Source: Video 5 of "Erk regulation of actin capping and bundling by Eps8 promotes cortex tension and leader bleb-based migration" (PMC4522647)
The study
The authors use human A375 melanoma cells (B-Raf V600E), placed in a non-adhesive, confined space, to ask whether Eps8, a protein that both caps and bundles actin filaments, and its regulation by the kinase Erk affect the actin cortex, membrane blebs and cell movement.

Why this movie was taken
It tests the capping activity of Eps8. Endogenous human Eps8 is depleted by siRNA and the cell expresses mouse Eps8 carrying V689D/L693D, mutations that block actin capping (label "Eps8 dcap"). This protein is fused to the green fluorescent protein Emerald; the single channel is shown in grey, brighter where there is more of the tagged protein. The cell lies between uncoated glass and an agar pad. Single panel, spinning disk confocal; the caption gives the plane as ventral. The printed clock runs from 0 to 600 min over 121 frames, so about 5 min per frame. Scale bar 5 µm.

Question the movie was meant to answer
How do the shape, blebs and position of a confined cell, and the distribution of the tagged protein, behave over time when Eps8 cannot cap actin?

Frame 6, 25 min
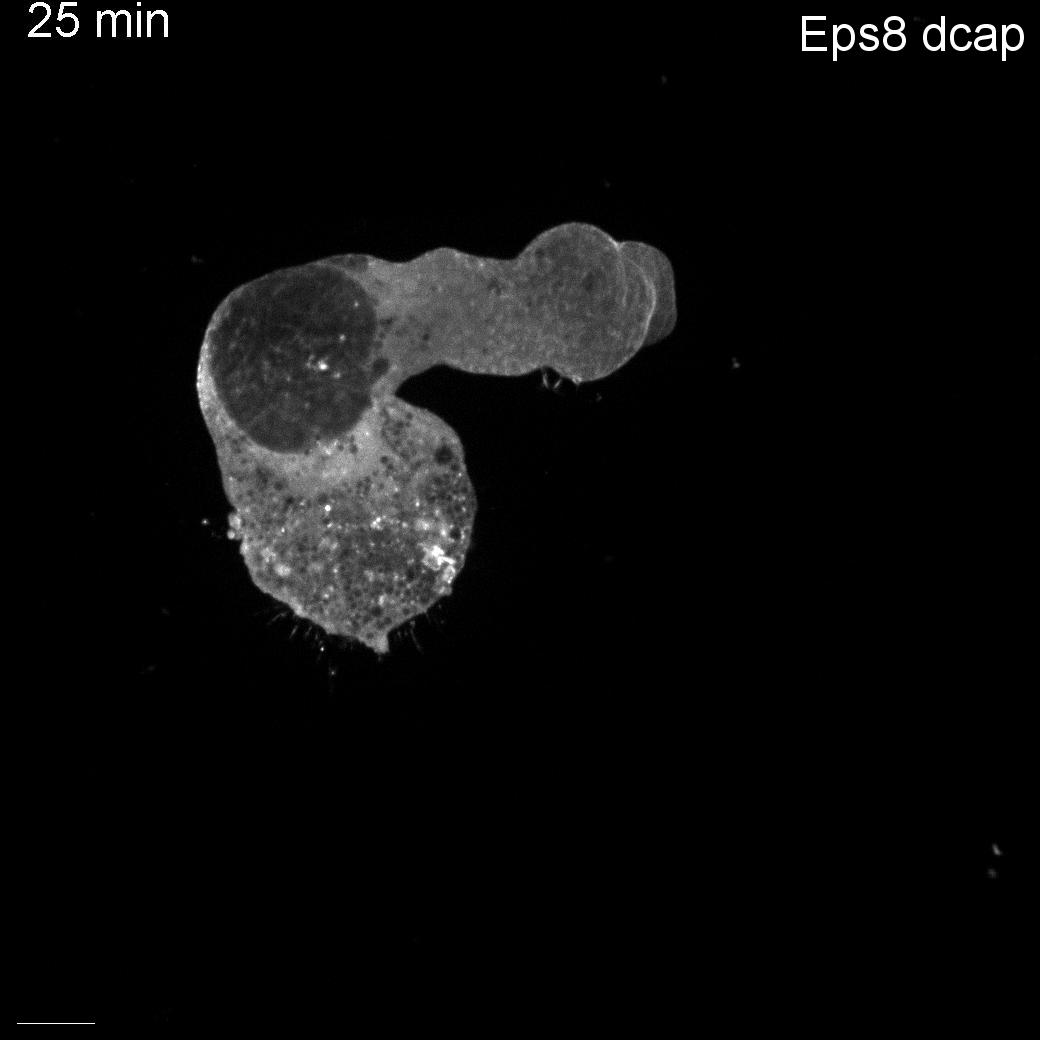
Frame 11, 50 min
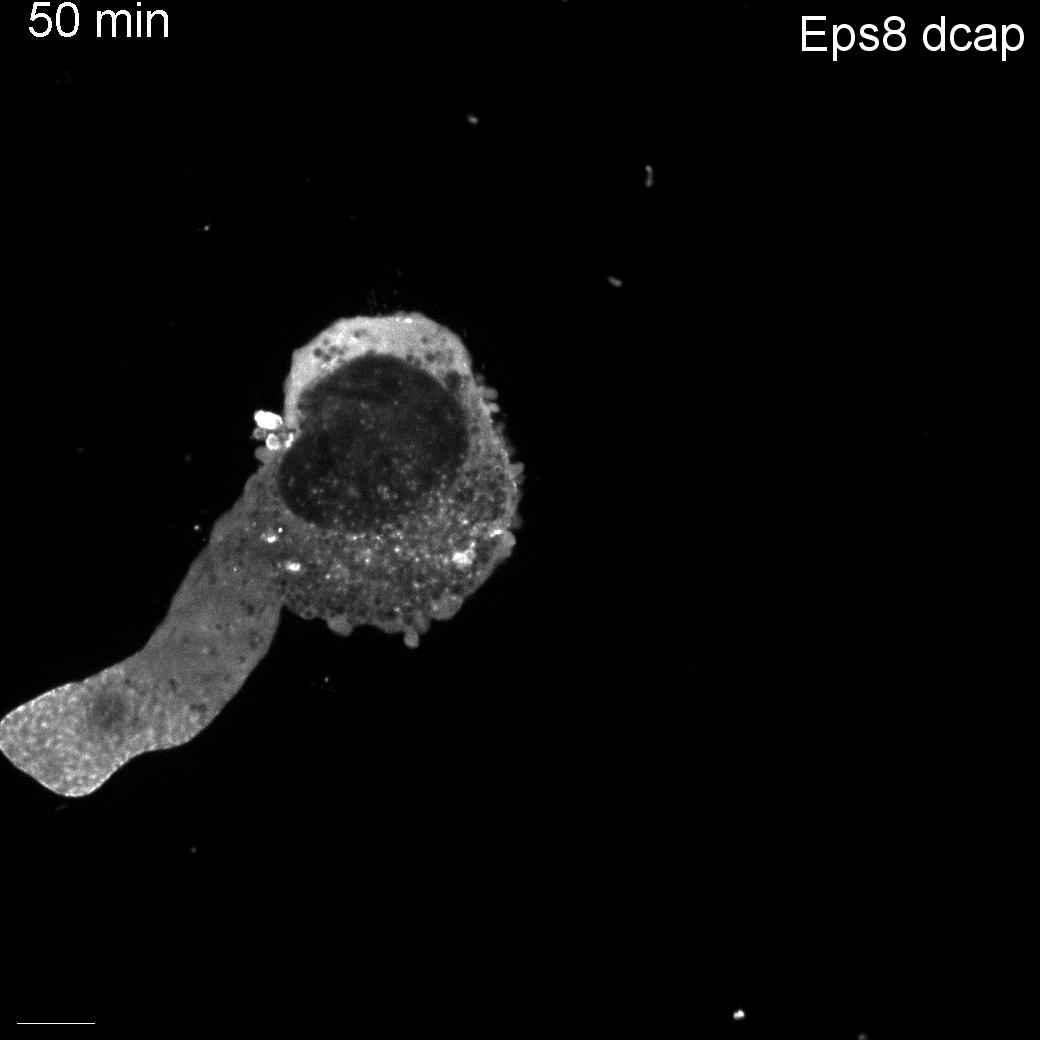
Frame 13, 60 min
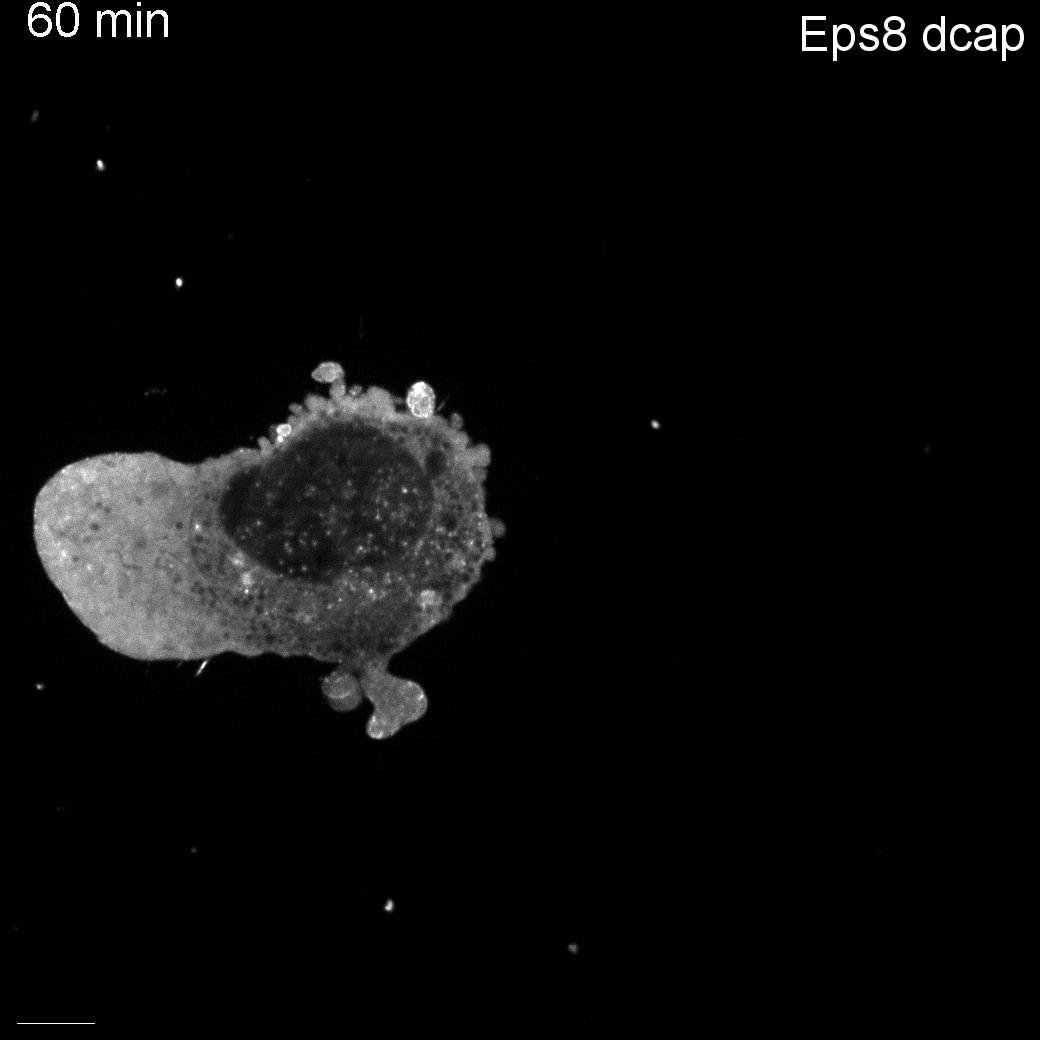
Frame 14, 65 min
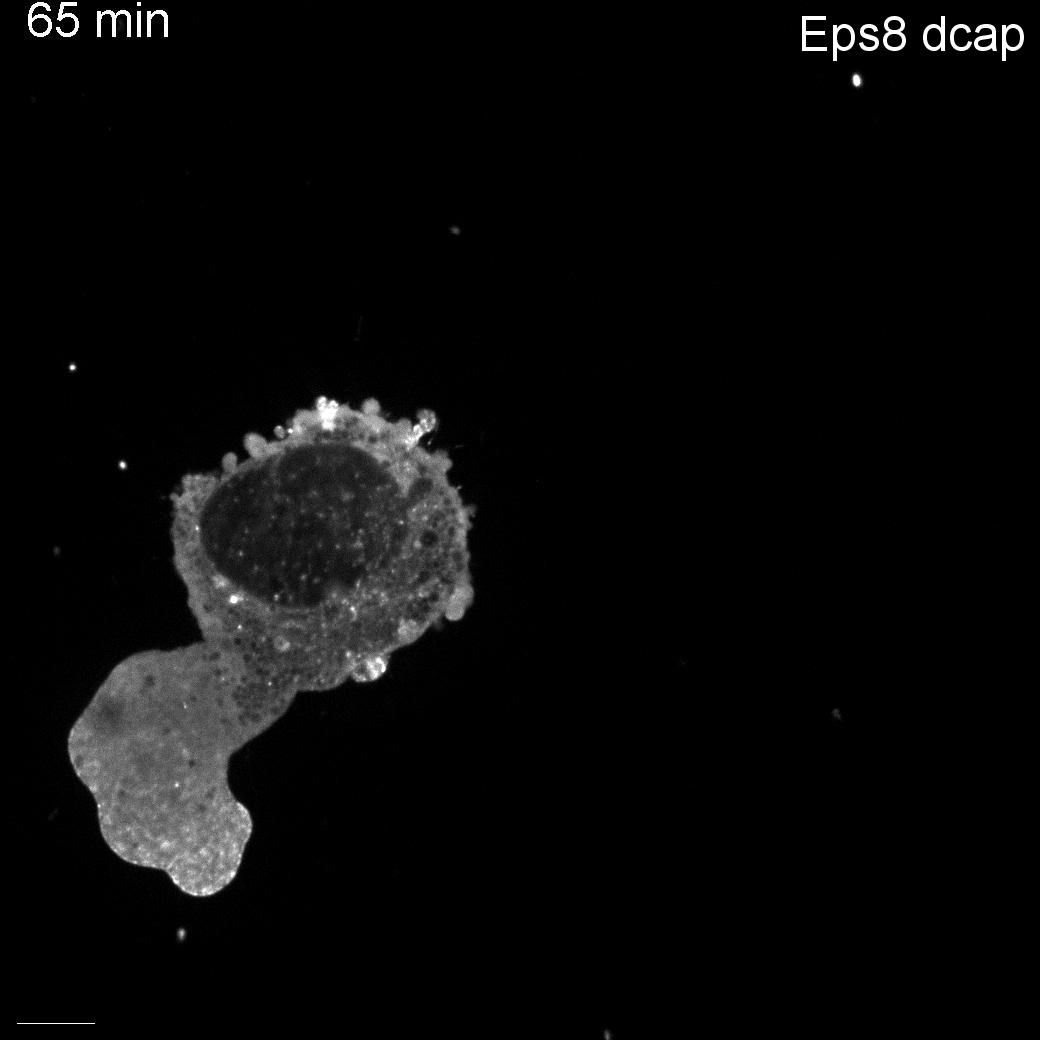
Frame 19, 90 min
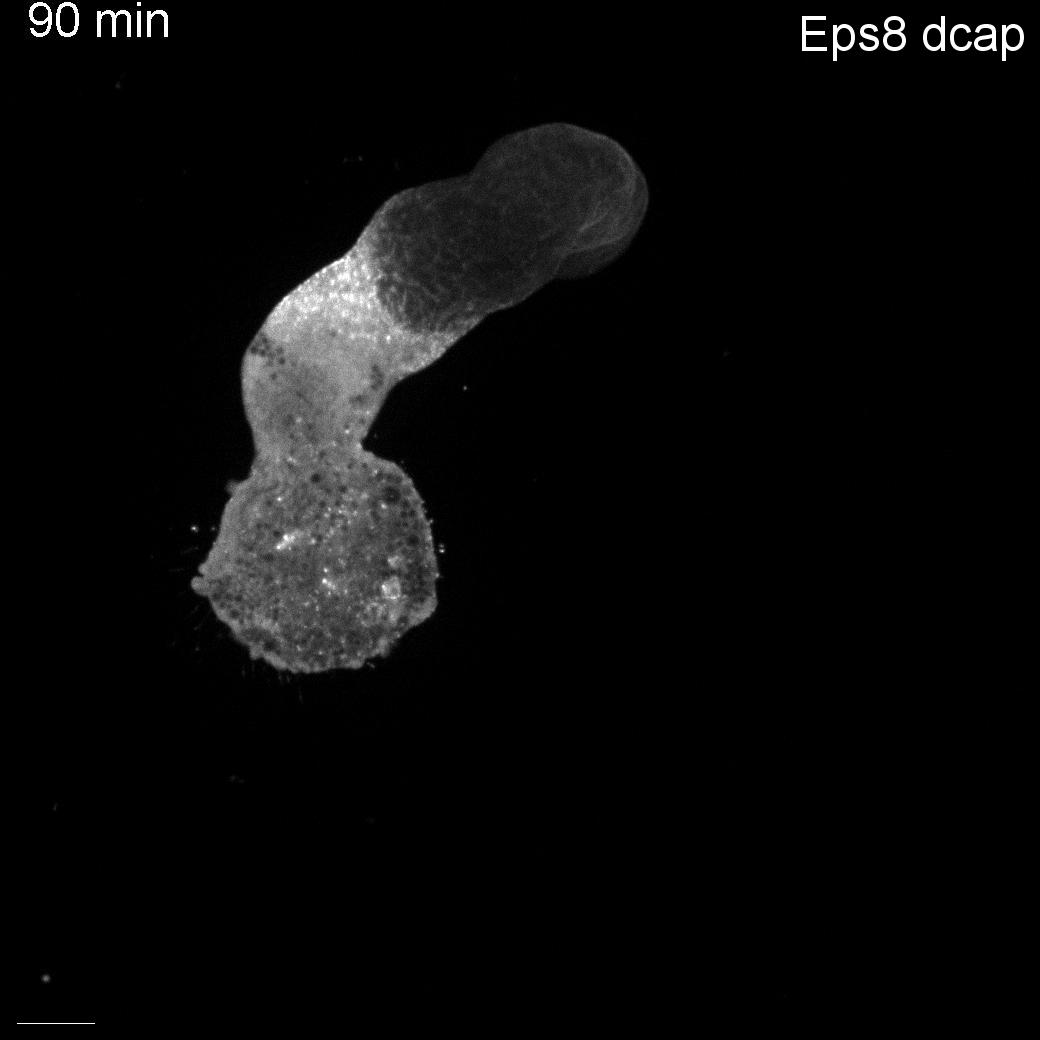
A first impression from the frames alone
Large outlets may alternate between two opposed poles instead of switching at random. Seen: the dominant outlet leaves one pole at 25-30 min, roughly the opposite pole at 50-65 min, the first again at 85-120 min, and the opposite side for much of 140-205 min. Both sides are open at 255 min, the first dominates at 270-355 min, and the opposite side reopens at 370-430 min. The notes treat these as separate failures of polarity. Inference: this could be a slow, irregular seesaw along a remembered axis, with each pole rebuilding and contracting cortex while the other vents. Known: faster pole-to-pole cortical oscillations occur in dividing cells when polar contraction is unbalanced. Against it, several outlets are off axis (15, 150, 170 and 325 min) and only a few reversals are recorded.

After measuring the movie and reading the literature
Blebs take turns, but no fixed axis shown
In one squeezed melanoma cell, large blebs on different sides took turns to fill and empty, and the first five switches were roughly opposite, but the sites then wandered and eight switches in one cell are too few to show a remembered two-pole axis.

First, what is missing: this is one cell with eight switches. No other movie of this mutant or of a wild-type rescue is long enough to test an axis, and cause was not imaged.

A melanoma cell squeezed under agar pushes out very large blebs. The first reader saw them leave one side, then the opposite side, and asked whether the cell seesaws along a remembered axis. I measured the direction of protruded area in all 121 frames.

The early reversals are real. The main outlet pointed up (76 deg) at 20-45 min, down-left (227) at 50-80, up again (69) at 85-135 and left-down (205) at 140-155 min. It then moved to 358, 268 and 149 deg. From 250 min one outlet stayed on the right to the end, holding the nucleus in most of that time, with a smaller left outlet in most frames from 370 min. The late phase is mainly coexistence.

Five of eight switches exceed 135 deg, against three expected if a new outlet merely avoids the old one (p = 0.14; shuffled p = 0.20). In the reader's window it is four of seven (p = 0.24 and 0.40). Directions do not cluster on one axis (p = 0.41), although a tight synthetic seesaw of the same length is detected 87% of the time. A single lasting axis is therefore not supported.

Some results go the other way. The first five steps are all opposed (p = 0.007-0.018, chosen after the fact). Outlets also trade area slightly more strongly at 180 than at 120 deg, compared with randomly rotated episodes (p = 0.045 and 0.025). A brief bias to the opposite side remains possible, so I cannot decide the weaker form.

The firmer result is exchange: one outlet grows as another empties. Most of it needs no axis, since random directions give -0.36 against the observed -0.41. Shared volume is the likely reason, by inference. The nucleus may help: three of nine outlets open within 32 deg of it and six at 98-161 deg, but this too is after the fact.

In Video 2, sampled by eye, one bleb direction is kept from about 80 min until the cell leaves view.

The paper reports larger blebs and more migrating cells, and the passages read do not describe switching. Figure 5A matches frames 82-118, the late phase; Figures 1, 2 and Figure 7 supplement 2 show no such analysis. Multiple and short-lived large blebs are already described in confined A375M2 cells. Only the angle sequence in this one cell is new.

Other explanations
1. Bias to the opposite pole, with an axis that drifts over about 1-2 h (weak form of the first reader's idea). For: 5 of 5 early steps above 135 deg; surrogate p 0.045 and 0.025. Against: 5 of 8 overall and 4 of 7 in the reader's window are not above chance; the last three steps are 90-128 deg; early stretch chosen after the fact. 0.2.

2. One axis remembered through 25-430 min (strong form). For: 76-227-69-205 sequence. Against: outlets at 358, 268, 149; R2 p 0.41; axial autocorrelation for 0-245 min falls to about 0.2 by 20 min (though 0.37 at 90 min) and -0.12 at 125 min; no exchange at 180 deg after 250 min. 0.05.

3. The nucleus sets the two sides. For: 3 of 9 outlets open within 32 deg of the nucleus, 6 of 9 at 98-161 deg, 0 of 9 between (uniform chance 0.018, gap chosen after seeing it); the lasting right outlet starts as the nucleus enters it. Against: 5 of 9 beyond 120 deg, p 0.14; in 4 of 9 the nucleus is within 53 px of the body centre, so its direction is poor. 0.12.

4. Uneven confinement or attachment to glass favouring certain directions. Against: early outlets span most of the circle. Untestable with one cell. 0.05.

5. Artefact of centre or radius. Reversals at 25-135 min are visible by eye and survive radius 120-180 px and most jitter runs; minor later episodes merge or split. 0.03.

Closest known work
PMC13364714 (opened, passages), nearest: confined A375M2 melanoma cells are sorted into transient round, multiple elongated, dynamic elongated (lifetime under 25 min) and leader blebs (over 25 min). Same: several or short-lived large blebs are a recognised state. Differs: no order or angle of switching in the passages read; no Δcap mutant. Left as new here: only the angle sequence in one cell.

PMC4328143 (opened, passages): contractility fluctuations trigger polarisation into a stable bleb, kept by cortical flow feedback. Similar to late persistence; zebrafish cells; no alternation found in passages.

PMC8253594 (opened, passages): direction autocorrelation of migrating A375-M2 cells, not outlet angles.

PMC5532237 (not opened, abstract): geometry predicts bleb sites in Dictyostelium.

Pole-to-pole oscillation in dividing cells and cortex-breakage shape oscillation are recalled leads; my searches did not return those papers, so they are not tests.

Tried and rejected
Automatic body centre from granular texture: jumped onto the nucleus. Wide 60 deg sectors: r at 120 deg ranged from +0.30 to -0.84 depending on axis, against -0.26 to -0.83 at 180 deg, so a claim that exchange is the same at both separations was dropped; narrower sectors and rotated surrogates were used instead. Reader's window first scored as 3 of 6, corrected to 4 of 7. Axial autocorrelation after 250 min: high only because one outlet stays put. Simultaneous outlets: median separation 128 deg with 32% above 135 before 245 min, 161 deg with 73% above 135 after, so opposed pairs mark the late two-outlet shape. Videos 1, 4, 6, 7 as controls: unsuitable.

